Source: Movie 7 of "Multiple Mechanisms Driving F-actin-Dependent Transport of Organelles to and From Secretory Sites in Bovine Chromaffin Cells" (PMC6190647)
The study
The authors culture chromaffin cells from bovine adrenal glands, make them secrete by depolarising them with high potassium (59 mM KCl), and use live confocal microscopy to examine the F-actin cytoskeleton and organelles.

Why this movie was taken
It follows F-actin and secretory vesicles together in one stimulated cell. Green is EGFP-LifeAct, which binds F-actin; red is RFP-tagged NPY, which labels dense-core (chromaffin) vesicles. Yellow is overlap of the two colours. It is a single view of a cortical section in the equatorial plane, at 30°C, without drug treatment. The file opens with a text title card. According to the caption, "S" marks the stimulus time and playback is accelerated 5x. The methods describe 60 s recordings with stimulation from 10 to 50 s; whether this file covers exactly that period is unsure. The frame interval and scale of this file are not given.

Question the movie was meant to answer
How do the cortical F-actin and the vesicles behave before, during and after stimulation, and what is the relation, if any, between them?

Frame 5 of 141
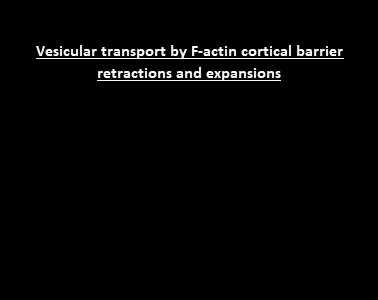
The chromaffin cell of the adrenal medulla stores catecholamines and peptides such as NPY in dense-core vesicles and releases them by calcium-triggered exocytosis. Beneath its plasma membrane lies a dense F-actin cortex, which other work describes as both a barrier that keeps most vesicles from the membrane and a scaffold that holds and moves them, partly through myosin II and V. High potassium depolarises the membrane and opens voltage-gated calcium channels. The calcium that enters drives SNARE-mediated fusion of docked vesicles and, in earlier studies, remodels the cortex through severing proteins such as scinderin and through actomyosin contraction.

Here LifeAct reports the cortical filaments and NPY-RFP the vesicles, so the experiment can ask whether vesicles move through gaps in the cortex, travel with it as it shifts, or move independently. Overlap of the two signals would show proximity within optical resolution, not attachment.

No cell is visible yet: this frame is only the title card, so the resting state remains unknown. Its wording, that cortical retractions and expansions transport vesicles, is the authors' interpretation, to be tested against the coming frames. Before the stimulus, I would expect a fairly continuous cortex with vesicles in and beneath it.

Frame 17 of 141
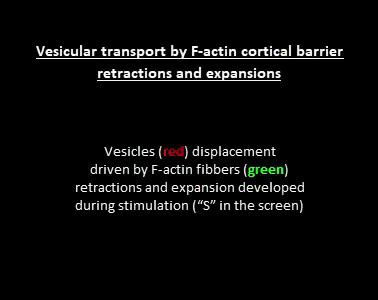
The chromaffin cell is still not in view, so this interval says nothing about its cortex or vesicles; the title card has only gained text. That text sharpens the authors' claim: F-actin fibres drive vesicle displacement by retracting and expanding, and these movements develop during stimulation.

The claim can be tested. If actin carries the vesicles, NPY-labelled vesicles should move in the same direction and at the same time as the neighbouring LifeAct-labelled cortex, and the movement should increase once "S" appears. If vesicles instead move through gaps or along other tracks, some should shift while the nearby actin stays put. Joint movement alone would not prove that actin does the pulling, because a change in the shape of the whole cell, or drift when the high-potassium solution is applied, would shift both together. The frames before "S" will matter most as the baseline, since resting cortex probably also fluctuates.

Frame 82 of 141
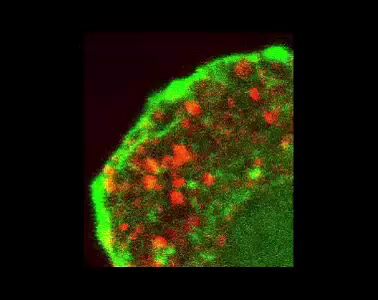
The chromaffin cell keeps its cortex as a continuous but uneven F-actin shell, with most of its labelled vesicles on the cytoplasmic side. LifeAct marks a rim that thickens into dense patches and thins between them, and one strand splits off inward, enclosing a pocket that holds a dim NPY-labelled spot. So the cortex is more a three-dimensional mesh than a simple wall, and the pocket could be a cage or a fold seen in section.

A few vesicles overlap the rim, where they could be docked or held in the mesh; many more lie deeper, some beside small F-actin patches. The largest NPY spots are probably clusters, since single dense-core vesicles are only about 0.3 µm across. The smooth, vesicle-free region is probably the nucleus, with LifeAct small enough to diffuse in.

No "S" is shown, so stimulation is probably off, but one view cannot show whether this is rest or recovery, nor any movement.

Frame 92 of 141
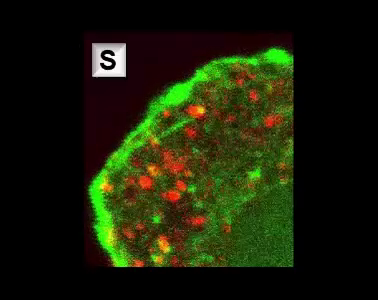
The resting chromaffin cell already remodels its actin and shifts its vesicles before stimulation. "S" appears only in the latest frame, so the earlier view was probably rest, and almost all of this change is baseline rather than a response to potassium. The inner F-actin strand goes from wavy to straighter and its tip reaches further inward, perhaps through myosin tension, filament growth or tilting into the focal plane.

Vesicles mostly jostle locally, as if confined by the mesh. The NPY cluster beneath the thick cortical patch shifts slightly inward with that patch, while the F-actin spot near the nucleus barely moves. This argues against simple drift and fits mechanical coupling, though a small local shape change would look the same.

One of two NPY-labelled spots against the rim at the outer corner disappears between one frame and the next, just before "S". Spontaneous fusion, a slip along the rim or loss from the plane could explain it. NPY signal also falls steadily across the cell at rest, mostly as bleaching would cause. The large central cluster loosens. The rim remains continuous, so no breakdown is visible.

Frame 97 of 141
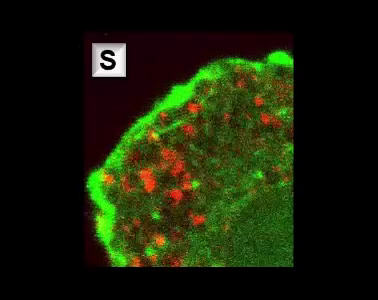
The chromaffin cell's cortex begins to bend soon after stimulation starts, without opening. At the cell's outer corner the F-actin rim rounds into a bulge, the stretch beside it gradually folds inward, and the far upper rim sinks, while LifeAct stays continuous. Such bending fits calcium-driven actomyosin contraction, with pressure or a locally softer cortex raising the bulge, but osmotic or solution-flow effects remain possible.

The NPY-labelled vesicle tucked inside the corner keeps its place against the rim as the corner moves, and the vesicle at the base of the inner strand shifts outward with the strand. A vesicle beneath the sinking upper cortex moves inward by a similar distance, while some central ones hardly move, so the whole cell is not simply drifting. This supports local coupling but does not show that actin pulls.

Deeper, two neighbouring vesicles or clusters come together, and one loses its LifeAct overlap, probably as actin disperses or leaves the focal plane. A small vesicle touches the rim and then separates again, so this contact did not end in visible fusion.

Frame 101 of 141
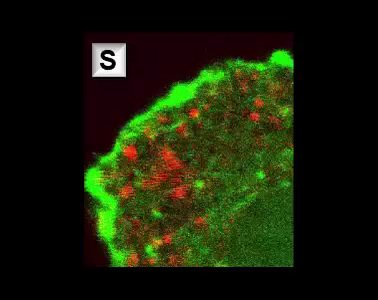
The stimulated cell bends its cortex further: the rim now moves from frame to frame more than twice as fast as before "S". The corner pushes outward into a knob. Just above it the F-actin rim thins by about a third and becomes concave, not because it sinks but because it is held back while the cortex on either side advances. A thin, tethered or contracting stretch could do this. Below the knob the rim does fold inward. No break is visible.

One vesicle or cluster of the central pair separates, crosses toward the corner over about three vesicle widths, and probably becomes the spot that overlaps LifeAct at the rim, beside the vesicle already there. Its partner mostly stays. The traveller goes the same way as the bulging cortex but several times further, so it is not simply riding it; pulling by unresolved filaments, myosin V or microtubule motors is possible.

In the latest frame a bright vesicle lies beneath the concave stretch. It could be the traveller, turned back, or a dimmer vesicle entering focus. NPY signal smears along the scan lines through the corner, central cluster and rim, a brief jolt that prevents calling fusion.

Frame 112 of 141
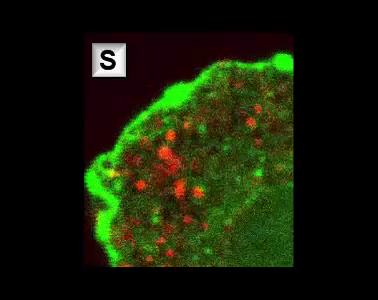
The stimulated cortex keeps reshaping without a visible break, and vesicles near it respond differently from place to place. The corner knob pushes out until it meets the edge of the imaged field. Inside it, the LifeAct-labelled F-actin opens into a thin loop around a dark pocket, and a fainter second compartment begins to form beside it, perhaps by local thinning, new filament growth or tilting of a fold. One vesicle stays at the pocket's inner edge and gains LifeAct overlap, as if held by the mesh. Its neighbour moves inward almost two vesicle widths, about three times as far as the adjacent fold, so it is probably not just riding that cortex.

Further up, the rim beside the thick patch smooths and thins, as if under tension. The far upper rim sags for a few frames and then largely returns, yet two vesicles beneath it end up further in or displaced sideways, so here they do not follow the rim.

The bright vesicle beneath the concave stretch vanishes in one frame as a new bright spot appears at the central cluster, so it may have moved deeper; fusion cannot be claimed. Deeper, a vesicle settles beside an F-actin spot, perhaps tethered.

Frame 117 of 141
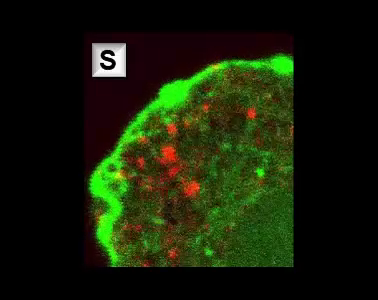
The stimulated cell pulls its corner knob inward while the cortex beside the thick F-actin patch pushes outward, so the shell retracts and expands in neighbouring regions at once. Inside the knob, LifeAct closes further around the second compartment, while the earlier dark pocket persists beside it. That both persist favours a real mesh or folded cortex, perhaps opened by local severing, though fold tilting remains possible.

The NPY-labelled vesicle on the pocket's inner edge moves inward with the knob by a similar distance and keeps its LifeAct overlap, the clearest sign here that actin and vesicle are coupled. The vesicle near the inner strand's tip shifts outward, as does the thick patch. Opposite movements argue against drift but do not prove actin pulls. Along the upper rim, another NPY-labelled spot strengthens and stays within the F-actin, as a docked or mesh-held vesicle would.

The vesicle that earlier left the corner stays still, then fades well beneath the rim, so it probably left focus. Two deeper pairs each become one spot, through clustering, overlap or loss of one from the plane.

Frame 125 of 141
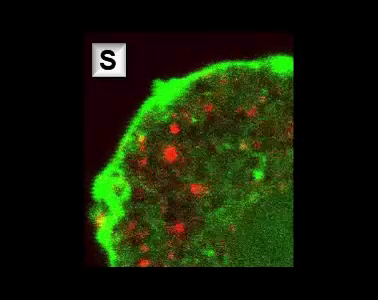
The stimulated chromaffin cell now shortens part of its inner actin mesh while building outward elsewhere. The F-actin strand that ran inward above the corner knob shrinks back to a short stub near the rim, beside an NPY-labelled vesicle that lay along it. That vesicle barely moves, so it does not follow the strand. Local severing or depolymerisation could explain this, as could tilting out of focus. The thick patch gradually extends a small outward spur, probably through new polymerisation or local pressure.

The knob retracts to about its resting outline. In it, the second compartment closes into a clear ring roughly two vesicle-spots wide and the earlier pocket shrinks. The coupled vesicle's NPY signal fades over about eight frames; so gradual a loss fits leaving the plane or slow emptying better than sudden full fusion.

The vesicle on the upper rim dims and shifts along the cortex toward the thick patch, so it probably slides within the rim rather than fusing.

In the outer fold, an NPY spot brightens at the outer side of the main F-actin rim with hazy LifeAct around it, perhaps a vesicle in a thin protrusion rather than freed cargo.

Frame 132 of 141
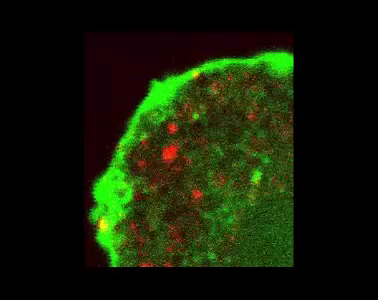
The stimulated cell slows its cortical movement and begins to relax before stimulation ends. "S" goes off only in the latest frame, so nearly all of this change belongs to the stimulus and recovery has barely been sampled. The far upper rim moves back outward, the thick F-actin patch keeps its spur and edges further out, and the knob's ring narrows by about a fifth while its older pocket fills with LifeAct. The rim stays unbroken. Beneath the thick patch the LifeAct meshwork thickens, probably as filaments gather or grow there.

An NPY-labelled spot strengthens on the rim beside the thick patch and stays there. It is probably the vesicle that had been sliding along the cortex, now held or docked. Persistence argues against its having fully released its NPY.

In the outer fold, LifeAct fills in around the NPY spot, which supports a vesicle inside an actin-rich fold rather than freed cargo. By contrast, the vesicle beside the strand's stub loses its LifeAct overlap but stays where it is, so losing its actin did not send it to the membrane. The large deep clusters barely shift, while several deeper spots fade, probably by leaving focus.

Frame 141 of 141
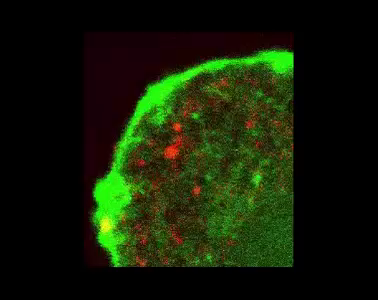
After stimulation ends, the chromaffin cell smooths its cortex but does not restore its earlier shape, and the rim again moves as little per frame as before "S". The thick F-actin patch loses its spur over several frames, as actomyosin tension or depolymerisation would allow, yet stays advanced beyond its resting position. The knob's ring fills in until its lumen is a slit. Beneath the patch, LifeAct continues to strengthen and rounds into a loop-like mesh, probably new or gathered filaments. Above the knob, the strand's stub, which never wholly vanished, again reaches inward.

In the outer fold, the NPY-labelled vesicle shifts slightly inward as the fold's outer edge draws in, which again supports coupling. The rim spot near the thick patch vanishes in a single frame at nearly full brightness while other vesicles keep theirs, making it a strong candidate for late fusion, though a jump out of the plane is possible. Deeper, the large cluster sends NPY signal toward its neighbour, probably as a vesicle separates or enters focus.

Overall, vesicles near the cortex often move with it while several others do not, so coupling is local. The cortex moved faster during "S", but this one cell cannot show that actin drives transport.

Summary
In the chromaffin cell, the F-actin cortex works as a flexible mesh that holds some dense-core vesicles near the membrane while others move in the deeper cytoplasm. In other work, stimulation remodels this mesh through scinderin and myosin II (PMC5748413). The cell is shown for 10 frames before "S", 40 with it (92–131) and 10 after, which matches a 60 s recording stimulated from 10 to 50 s, so one frame is probably about 1 s.

Before "S" the cortex and its inner strand already shifted slowly. In the first ten frames of stimulation the rim moved more than twice as fast per frame, then slowed, returning to the resting rate afterwards. The corner bulged into a knob by frame 101 and reached the field edge, with the rim folding inward below it. Around frame 117 the knob retracted while the cortex by the thick patch pushed outward. By frame 125 the knob's outline was back near rest but held an F-actin ring, and the patch had a spur. The spur withdrew and the ring's lumen closed to a slit by frame 141. No break was resolved, and no fusion could be confirmed.

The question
Partly. Cortical F-actin moves before, during and after stimulation, and most during it. Some vesicles share that movement: the one at the knob's pocket shifted inward with it (frames 112–117), and the one in the outer fold moved inward as the fold drew in (frames 132–141). Others did not: one crossed about three vesicle widths toward the corner, several times further than the nearby rim advanced (frames 97–101); one probably slid along the upper rim toward the thick patch (frames 121–126); and one stayed when the strand beside it shortened (frame 125). In other work, vesicles abutting the cortex are carried outward by transport that needs both actin and microtubules (PMC3906151). Coupling here is local. The short baseline, single cell, single plane and lack of actin inhibition leave transport by actin unproven.

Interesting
1. F-actin forms a ring in the knob (clear by frames 117–125) that narrows from about frame 125, as a vesicle at its edge gradually loses its NPY signal. Movie 6 of the same study shows a similar ring with a vesicle at its edge in a stimulated cell, also closing near the end of stimulation. It could be a cortical cage, an endocytic pocket, a tilted fold or an actin coat; at about twice a vesicle spot's width, a coat on one vesicle is less likely. I am fairly sure of the ring, unsure of its nature. Extracellular dextran with NPY-pHluorin would test this.

2. An NPY spot on the rim beside the thick patch, seen there for about eight frames, vanishes in one frame just after "S" ends (133–134) while other vesicles keep their brightness. It is the best fusion candidate after the stimulus, but a jump out of the plane is possible; a corner spot vanished as suddenly just before "S" (90–91). A pH-sensitive NPY reporter with faster imaging would separate these.

3. Bright NPY spots become fewer, from nearly 40 at frame 82 to about 10 by frame 139. The decline is already under way before "S" and does not speed up with it, and the diffuse NPY signal falls too, so bleaching probably accounts for much of it. Secretion and loss of focus may add to it. Unstimulated and calcium-free controls with volume imaging would help.

